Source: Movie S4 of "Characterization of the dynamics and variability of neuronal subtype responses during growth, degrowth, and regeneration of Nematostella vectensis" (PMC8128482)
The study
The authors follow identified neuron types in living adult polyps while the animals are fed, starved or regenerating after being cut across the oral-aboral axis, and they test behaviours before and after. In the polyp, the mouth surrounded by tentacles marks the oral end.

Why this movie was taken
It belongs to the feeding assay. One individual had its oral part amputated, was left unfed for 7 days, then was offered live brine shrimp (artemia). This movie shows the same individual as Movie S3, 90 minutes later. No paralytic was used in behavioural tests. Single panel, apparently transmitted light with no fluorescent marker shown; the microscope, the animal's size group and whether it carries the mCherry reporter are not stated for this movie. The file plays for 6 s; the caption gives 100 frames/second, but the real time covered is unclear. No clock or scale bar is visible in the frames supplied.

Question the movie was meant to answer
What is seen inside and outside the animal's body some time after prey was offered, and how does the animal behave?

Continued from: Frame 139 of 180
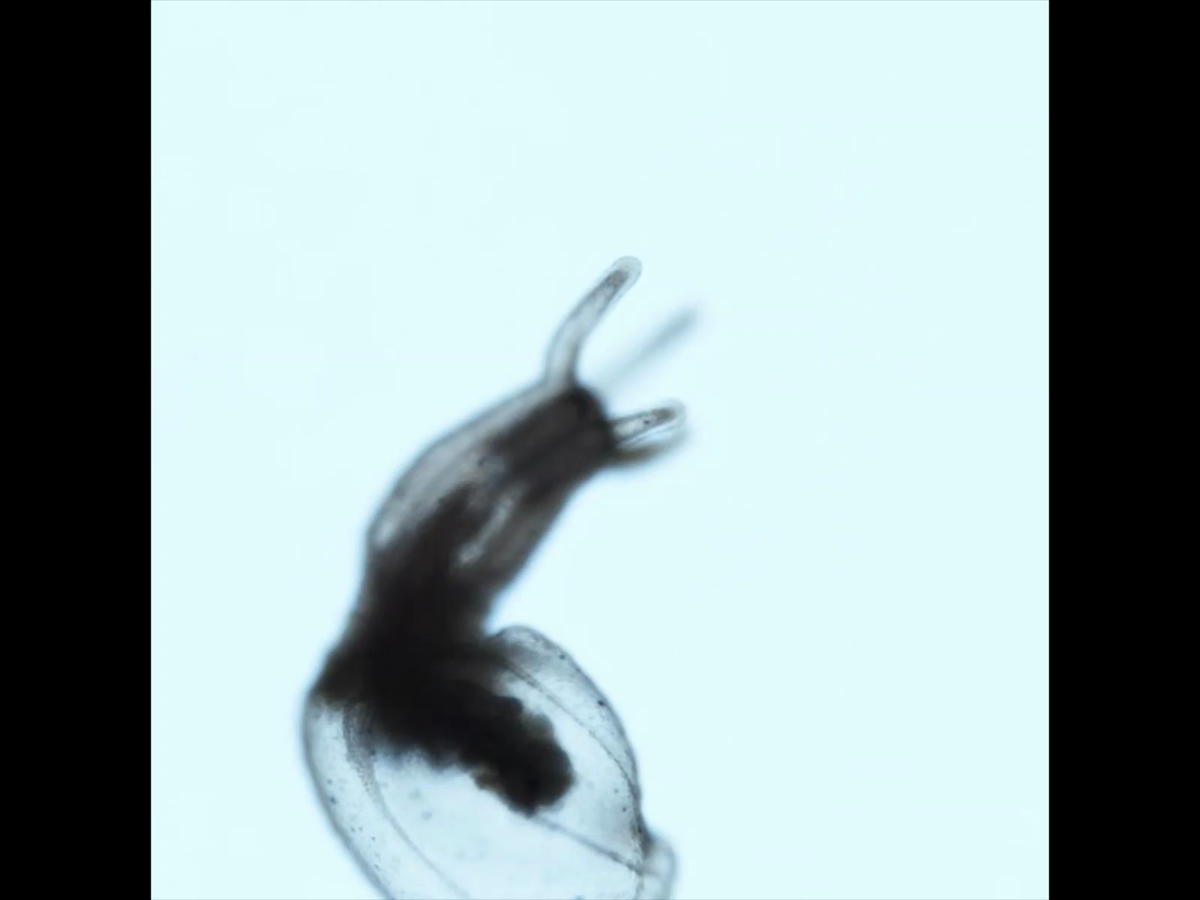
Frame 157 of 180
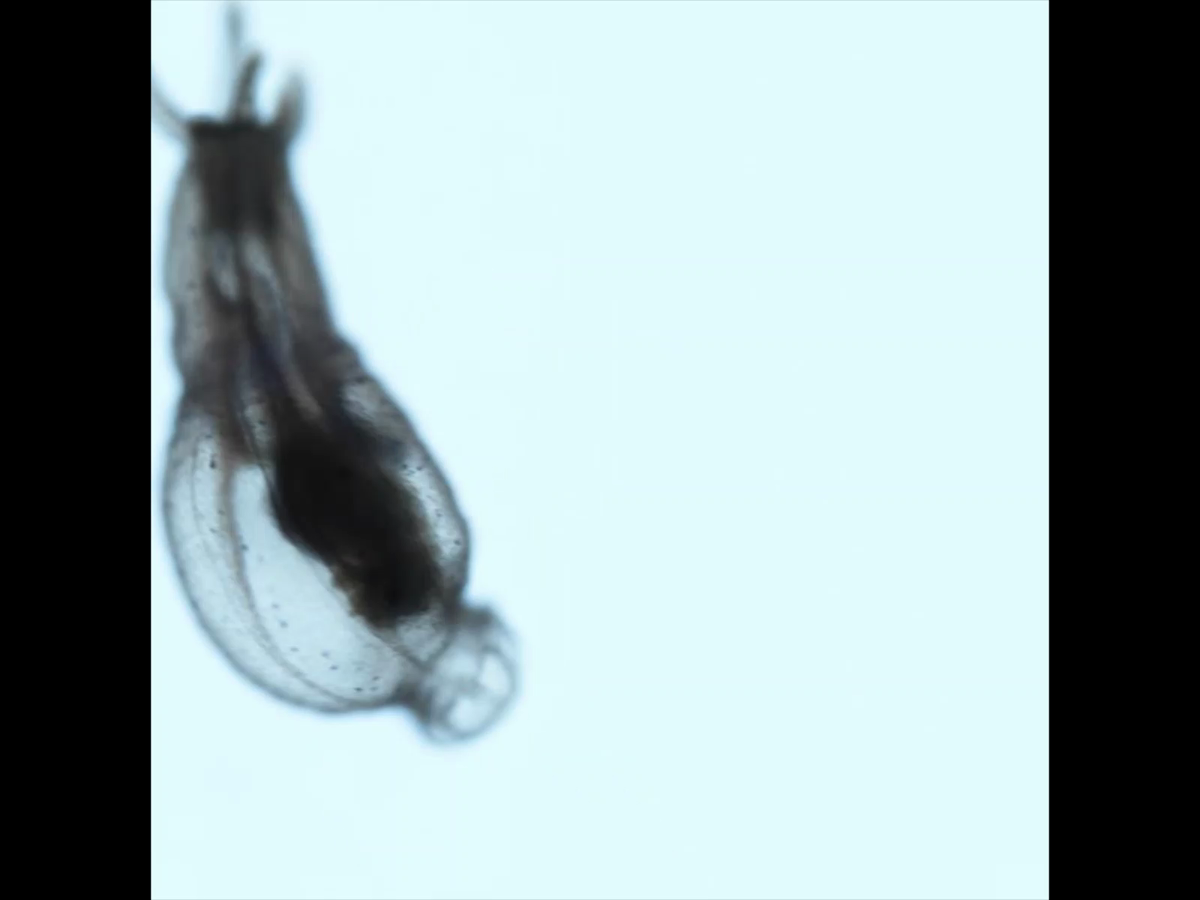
The polyp passes a constriction toward its base as it straightens. The mid-body waist is next seen at the aboral end of the dark material, then beyond it, and finally as a tight neck setting off the physa, where converging mesentery attachments show as spokes. This order fits one peristaltic ring of circular muscle running aborally, as in unmanipulated *Nematostella* (PMC6825365) and in the regenerated polyp of Movie S5. The base is out of view in the middle images, so the ring's arrival there is inferred from its position before and after. Clear fluid first widens the oral column behind the ring; by the end that column slims again above a shallow waist, perhaps the start of the next wave.

The kink opens, as expected when one-sided longitudinal contraction relaxes, and the dark material now lies in the aboral half as one compact spindle. With the bend gone, overlap explains this less easily. Long strands, probably mesenteries, run from the pharynx to it, and its scalloped edge suggests pleated mesentery bundled together, perhaps around food. The mouth looks closed, and no food is visible outside.

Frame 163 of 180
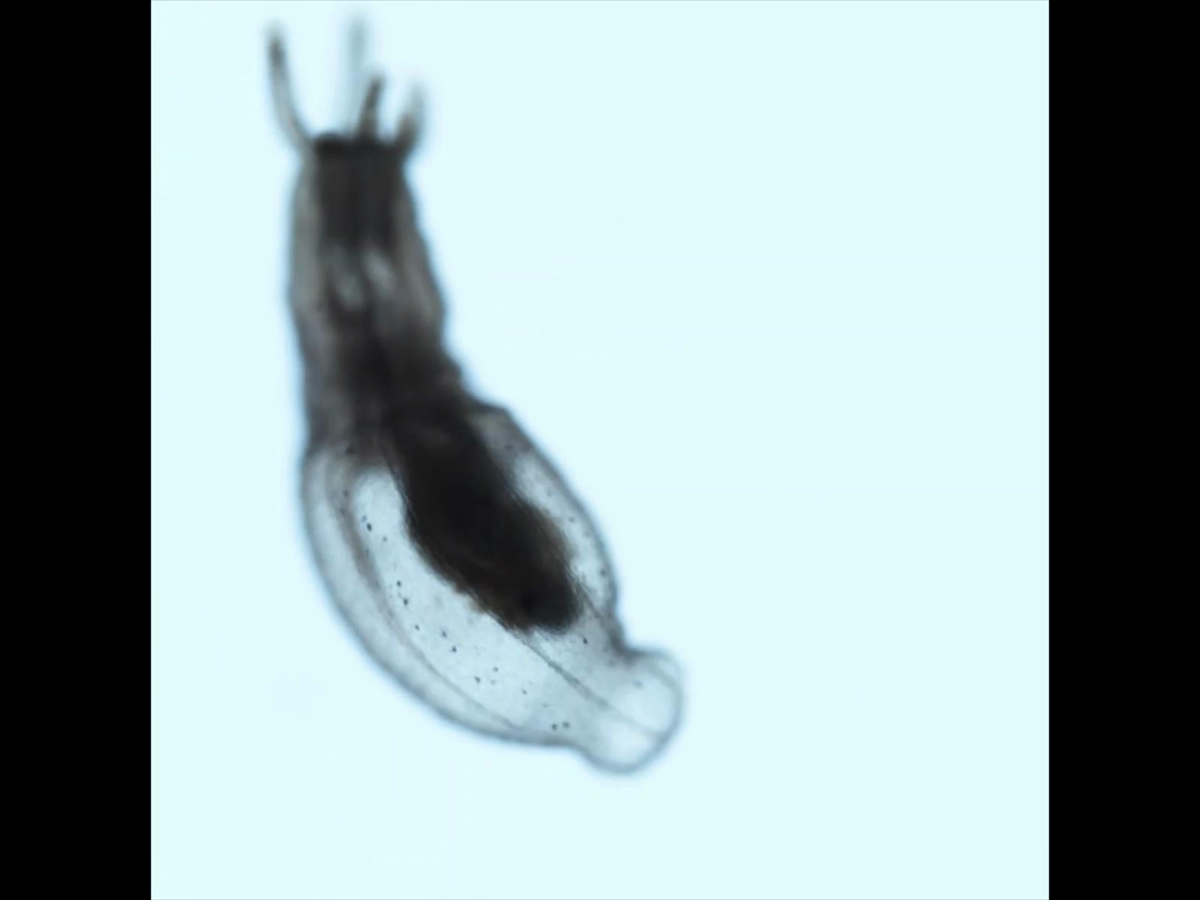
The polyp eases the sharp boundary at its base while extending slightly and keeping its oral column squeezed. The physa now joins the lower column more smoothly, and a fine line, probably a mesentery attachment, runs straight into it where converging spokes were seen before. Relaxation of circular muscle behind a finished wave would reopen this passage for gut fluid, as happens after each wave in Movie S5. However, the outer neck has hardly widened, so tilting of the base into side view may explain part of the change.

The food-bearing chamber slims and lengthens, and its dark spindle becomes more elongated with it, staying in one piece. Between it and the pharynx, the clear gaps among the strands shorten into denser tissue, probably mesenteries pressed together, so the spindle is probably a bundle of mesenteries with whatever food they hold. A sharper step where the squeezed oral column meets the chamber may mark the next circular constriction forming at mid-body, or one-sided longitudinal contraction returning. The mouth stays closed-looking, with no food visible outside.

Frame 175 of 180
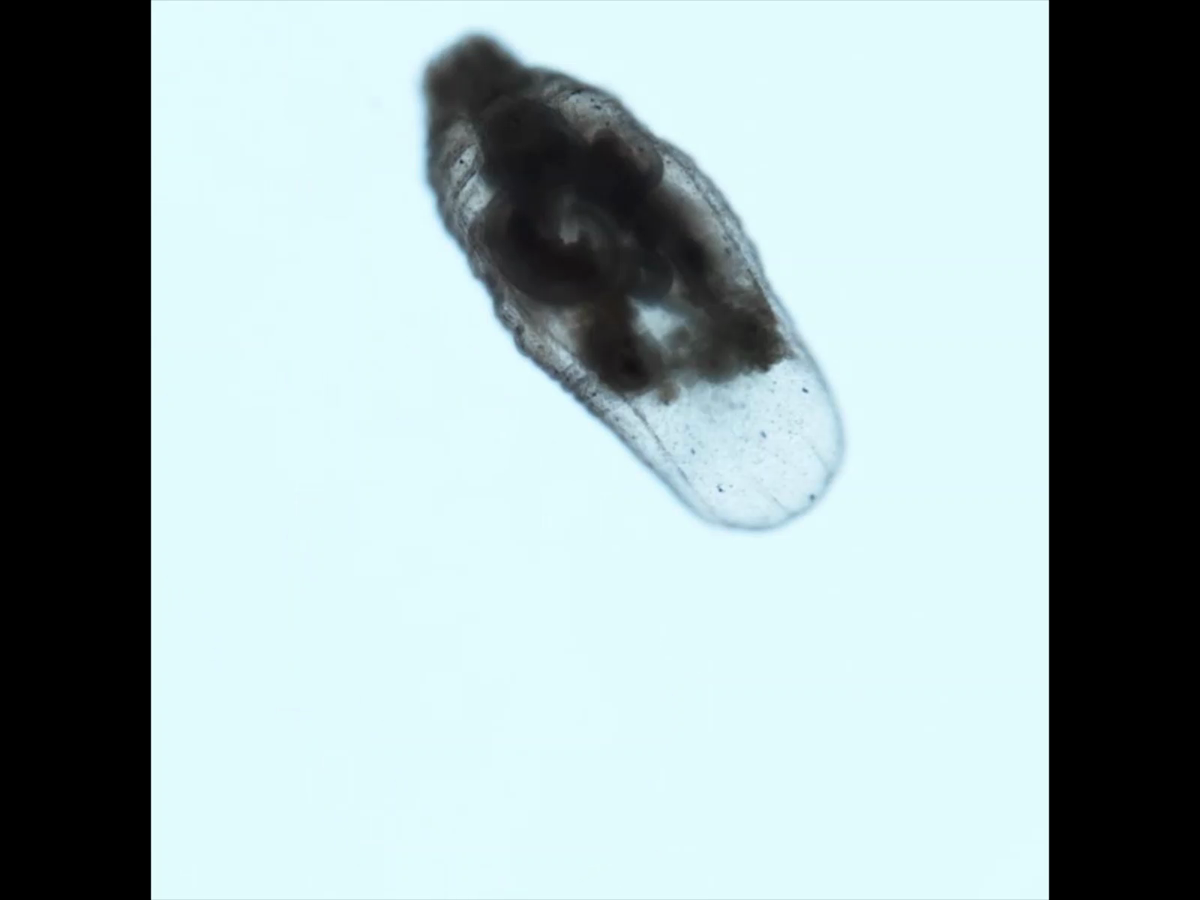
The polyp first drives gut fluid into its base, then withdraws its oral end. In the first half the column squeezes tightly around the pharynx and strands while the basal neck disappears and the aboral end balloons into a smooth bulb. This strengthens the case that circular muscle at the physa relaxed, rather than the base only tilting, and it resembles the stage before a new ring descends in Movie S5.

The body then shortens by about a quarter. The tentacles are no longer visible, the mouth end becomes a blunt knob, and the oral flanks crumple into transverse folds. Longitudinal retractor muscles in the mesenteries, together with tentacle muscles, probably pulled the crown in. A poke makes another regenerated polyp contract its tentacles (Movie S7), but no probe is visible here and the trigger is unknown.

As the oral column widens, the dark tract loosens into thick coils, probably shortened mesenteries and perhaps the displaced pharynx, with two ragged aboral lobes around a clear gap. This favours bundled mesenteries as the bulk of the dark tract, with any food pressed among them rather than forming one bolus. No food is visible outside.

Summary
The polyp is a fluid-filled tube. Circular muscle narrows and lengthens it, mesentery muscles shorten and bend it, and trapped gut fluid transmits the force. The file holds 30 distinct images, each shown for six frames, so times are playback times and no real speed can be read from it.

At the start, the rebuilt oral end carries tentacles and a pharynx, and two dark masses lie in the gut. The column is slightly longer by frame 25 (0.8 s), then shortens until just before frame 121 (4 s), while looped strands, probably mesenterial filaments, curl around the masses. Bulging shifts between the two ends, which would stir the contents.

From frame 121 the pattern fits peristaltic waves running toward the base, as in Movie S5. The wall is indented beside the aboral mass (121), and a ring cuts in above the physa, the basal end (133). A new waist then appears at mid-body (139), is seen farther aborally (145, 151) and ends as a physa neck (157). The base reopens (163) and balloons (169). By frame 175 (5.8 s) the crown has withdrawn and the dark spindle has loosened into coils.

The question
Inside, opaque material fills much of the gut throughout. Movie S3, of the same individual about 90 minutes earlier, shows artemia disappearing into the mouth, so ingestion is supported there rather than here. The oral mass has an olive-brown tint like artemia (frames 7–49), which fades from view as tissue covers it, so it is the likelier prey. The aboral mass is neutral, like mesentery. No artemia body part is recognisable, and dark coiled mesenteries were present before the meal in Movie S3, so opacity alone does not measure food.

Outside, no prey or expelled food is visible, although the base leaves the field around frames 133–151. The animal behaves actively: it squeezes, bends, passes constrictions to its base and retracts its crown, and its mouth looks closed until withdrawal hides it. This is consistent with a regenerated polyp that retained its meal and has working gut and body muscle. Digestion and nutrient uptake are not shown.

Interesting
1. The mesenteries gather into a spindle (157), then loosen into coils (175). Similar dark bundles accompany waves in Movie S5, where no meal is mentioned, so bundling need not be a response to food; waves and shortening could fold them passively. Confidence is moderate. Feeding fluorescent artemia to polyps with labelled mesenteries would separate food from tissue.

2. The physa closes and reopens at the end of what is probably an aboral wave (139–169). Untreated polyps are reported to make at least one such wave per minute (PMC6825365), so successive images here may be many seconds apart. The waves could mix gut fluid and press food against mesenteries, but that is a guess. Particle tracking with calcium imaging of circular muscle, before and after feeding, would test it.

3. The crown withdraws while the body shortens by about a quarter (175), with no visible trigger. The retractor muscles probably work across the regenerated region. In Movie S7 another regenerated polyp contracts its tentacles when poked, which supports recovered responsiveness but does not show what acted here. Calcium imaging across the cut site and focal nerve ablation could test neural control.

